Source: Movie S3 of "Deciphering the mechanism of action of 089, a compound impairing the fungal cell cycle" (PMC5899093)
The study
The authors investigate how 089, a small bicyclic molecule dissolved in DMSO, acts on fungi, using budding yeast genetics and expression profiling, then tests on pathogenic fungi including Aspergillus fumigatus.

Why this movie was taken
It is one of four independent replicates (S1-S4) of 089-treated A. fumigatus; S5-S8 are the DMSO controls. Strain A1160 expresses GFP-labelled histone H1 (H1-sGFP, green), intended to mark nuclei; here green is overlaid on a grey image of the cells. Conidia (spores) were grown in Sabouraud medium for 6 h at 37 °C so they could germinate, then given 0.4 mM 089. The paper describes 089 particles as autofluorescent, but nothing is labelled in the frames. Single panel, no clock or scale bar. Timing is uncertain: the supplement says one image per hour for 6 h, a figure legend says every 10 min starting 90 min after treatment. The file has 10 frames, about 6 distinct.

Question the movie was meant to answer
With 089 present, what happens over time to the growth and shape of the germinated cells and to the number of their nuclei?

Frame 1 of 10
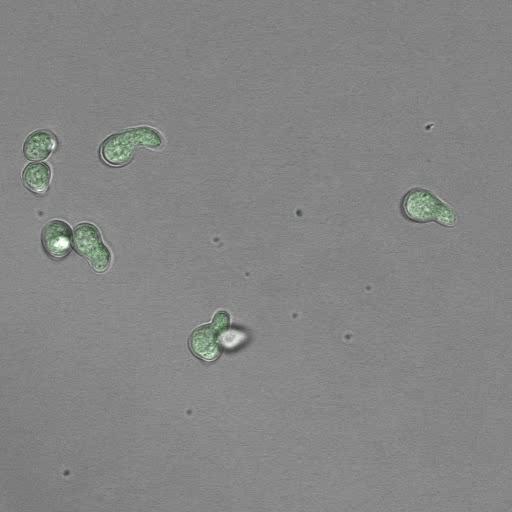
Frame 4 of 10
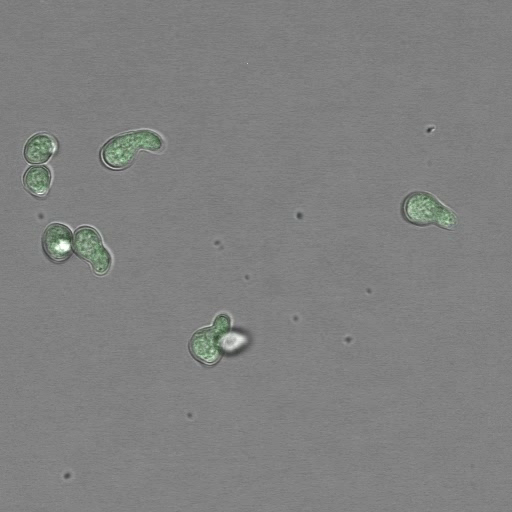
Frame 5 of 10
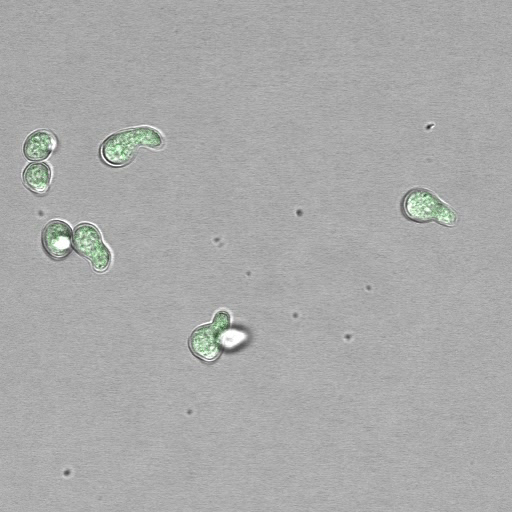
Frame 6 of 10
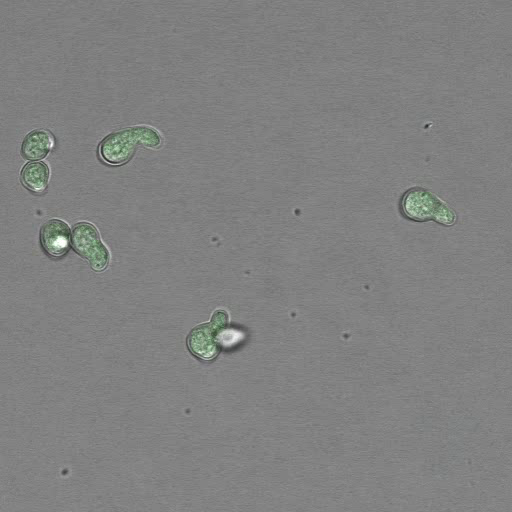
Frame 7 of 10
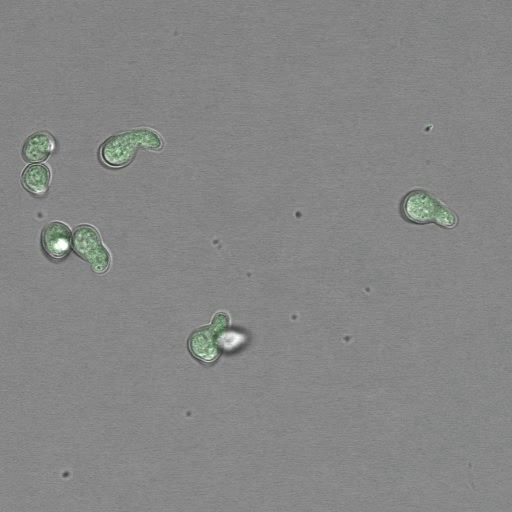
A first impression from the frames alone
H1-sGFP shows no nuclear pattern; its grainy signal fills the cells to the tube tips. Seen: signal extends through spore body and tube in every cell with no compact nuclei, and the pattern neither develops nor recovers. Earlier notes report compact nuclei from the first image in DMSO and a nearly constant signal level here. Known: a tagged linker histone should normally concentrate on chromatin, and H1 can pass between nuclei in Aspergillus nidulans (PMC6095493). Inference: histone may have left the nuclei, nuclear envelopes may have failed, nuclear GFP may have been lost or quenched (for example by acidification) leaving autofluorescence, or 089 taken up by the cells may supply the light. Any of these would make nuclear counts in this movie unreliable, so a low or unchanged count should not be read as blocked division.

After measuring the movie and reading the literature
Green glow in drug-treated mould isn't countable nuclei
In one movie of mould germlings given the compound 089, the green light meant to mark nuclei fills all seven cells as a fixed grainy glow, and the paper shows a similar glow elsewhere as drug inside cells, so this movie cannot show whether nuclei stopped dividing.

The control that would settle the cause, 089 on the parent strain without GFP, was not found in the passages read and cannot be run here. What follows is about what the images can and cannot show.

H1-sGFP should light up nuclei. In both DMSO movies opened it does: bright round spots from the first frame, increasing along growing hyphae, with black cytoplasm between them in S5. In Movie S3, with 089, a dim green grain fills the spore body and any tube in all seven cells. It is real structure: registered frames correlate at 0.81-0.97 and its area hardly changes. When DMSO nuclei were dimmed to similar brightness and recompressed, a nucleus-sized filter still scored them above S3 in 16 of 16 runs.

The other three treated movies opened look alike by eye, but the measurement does not carry over. S2 scores inside the control range and S4 partly so, S2 has up to 18 nucleus-sized spots, and two spread measures failed to separate S2 and S4 from DMSO. The firm claim is therefore limited to S3.

The first reader's observation stands, as does the warning about nuclear counts in this movie. The proposed causes remain untested. The paper gives an awkward clue: Figure 4c uses this kind of grainy look as evidence that autofluorescent 089 has entered the cytoplasm, while Figure 4e and the movie legends call it nuclei. One panel of 4c appears to be a pair of cells from Movie S2 turned by about 90 degrees, and 4e shows the same field. That match is one pair, made by eye.

Drug light inside cells is my leading explanation, at about 40%. Against it, dark free specks carry little or no green, and it does not by itself explain why bright nuclei are missing. Dying cells with natural autofluorescence (about 30%), histone spread into the cytoplasm (20%) and hidden nuclei (10%) remain.

Growth arrest in S3 is clear. The statement that nuclei did not divide is not supported by S3, because no nuclei can be resolved there. I found no report of this conflict. The nearest reporter failure I opened is salicylic acid suppressing H1-GFP light in Arabidopsis (PMC5441896); a later A. fumigatus study shows the missing control, a non-fluorescent parent (PMC11539212). What is new is only the conflict between the two readings and the measurement in S3.

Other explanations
1. Dying or dead cells: nuclear GFP lost, natural autofluorescence seen, perhaps at higher display gain, about 30%. For: no growth, nearly immobile grain, little or no green in free specks. Against: no viability test; the reported A1160 MIC is above 1 mM in a 48 h culture, so 0.4 mM need not kill. Black DMSO cytoplasm is weak evidence because gain is unknown.
2. H1-sGFP spread into cytoplasm (envelope or import failure), about 20%. For: compact nuclei missing, dim spread signal. Against: no before-drug frame, no DNA or envelope marker; coarse fixed grain is not what soluble protein should give.
3. Compact nuclei present but hidden by focus, overlay or compression, about 10%. For: S2 and S4 ratios overlap dimmed DMSO nuclei and S2 has 6-18 blobs over threshold. Against: S3 is below all 16 controls; sharp outlines in several cells.
4. Random camera noise: rejected (frame-to-frame correlation).

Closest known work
Nearest opened: PMC5899093 (source) shows the pattern and names it drug in 4c and nuclei in 4e. What is left as new: pointing out that the two readings conflict and measuring that S3 has no countable nuclei.
PMC5441896 (opened): salicylic acid lowers H1-GFP fluorescence in Arabidopsis without protein loss. Same: small molecule spoils an H1-GFP readout. Differs: plant, signal fades, no grainy cell-wide light.
PMC6095493 (opened): tagged H1 moves between nuclei in A. nidulans. Same: mobile H1 in Aspergillus. Differs: no drug; signal described in nuclei.
PMC11539212 (opened): A. fumigatus organelle reporters under antifungals, with the parent strain imaged to subtract autofluorescence, the control missing here. Differs: no nuclear H1 reporter or 089 in the passages found.
PMC12884456 (opened, searched terms gave no match): abstract reports A. fumigatus growth arrest under AmBisome.
PMC8546692 (not opened): abstract on Candida autofluorescence and weakly expressed proteins.

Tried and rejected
Noise: rejected. Transmission leakage: weakened. Dimness and compression hiding nuclei: rejected for S3, not for S2, open in part for S4, not tested in S1. Gini/CV: separated S3 and S1 but failed for S2 and S4. Free specks as fluorescent drug: little or no green, subject to chroma compression. S3 or S4 cells as further Fig. 4c panels: no convincing match. Growth areas are rough because masks include halos and debris. Not run: numerical registration of Fig. 4c to S2, as figure pixels were not available to the scripts; S7 and S8.

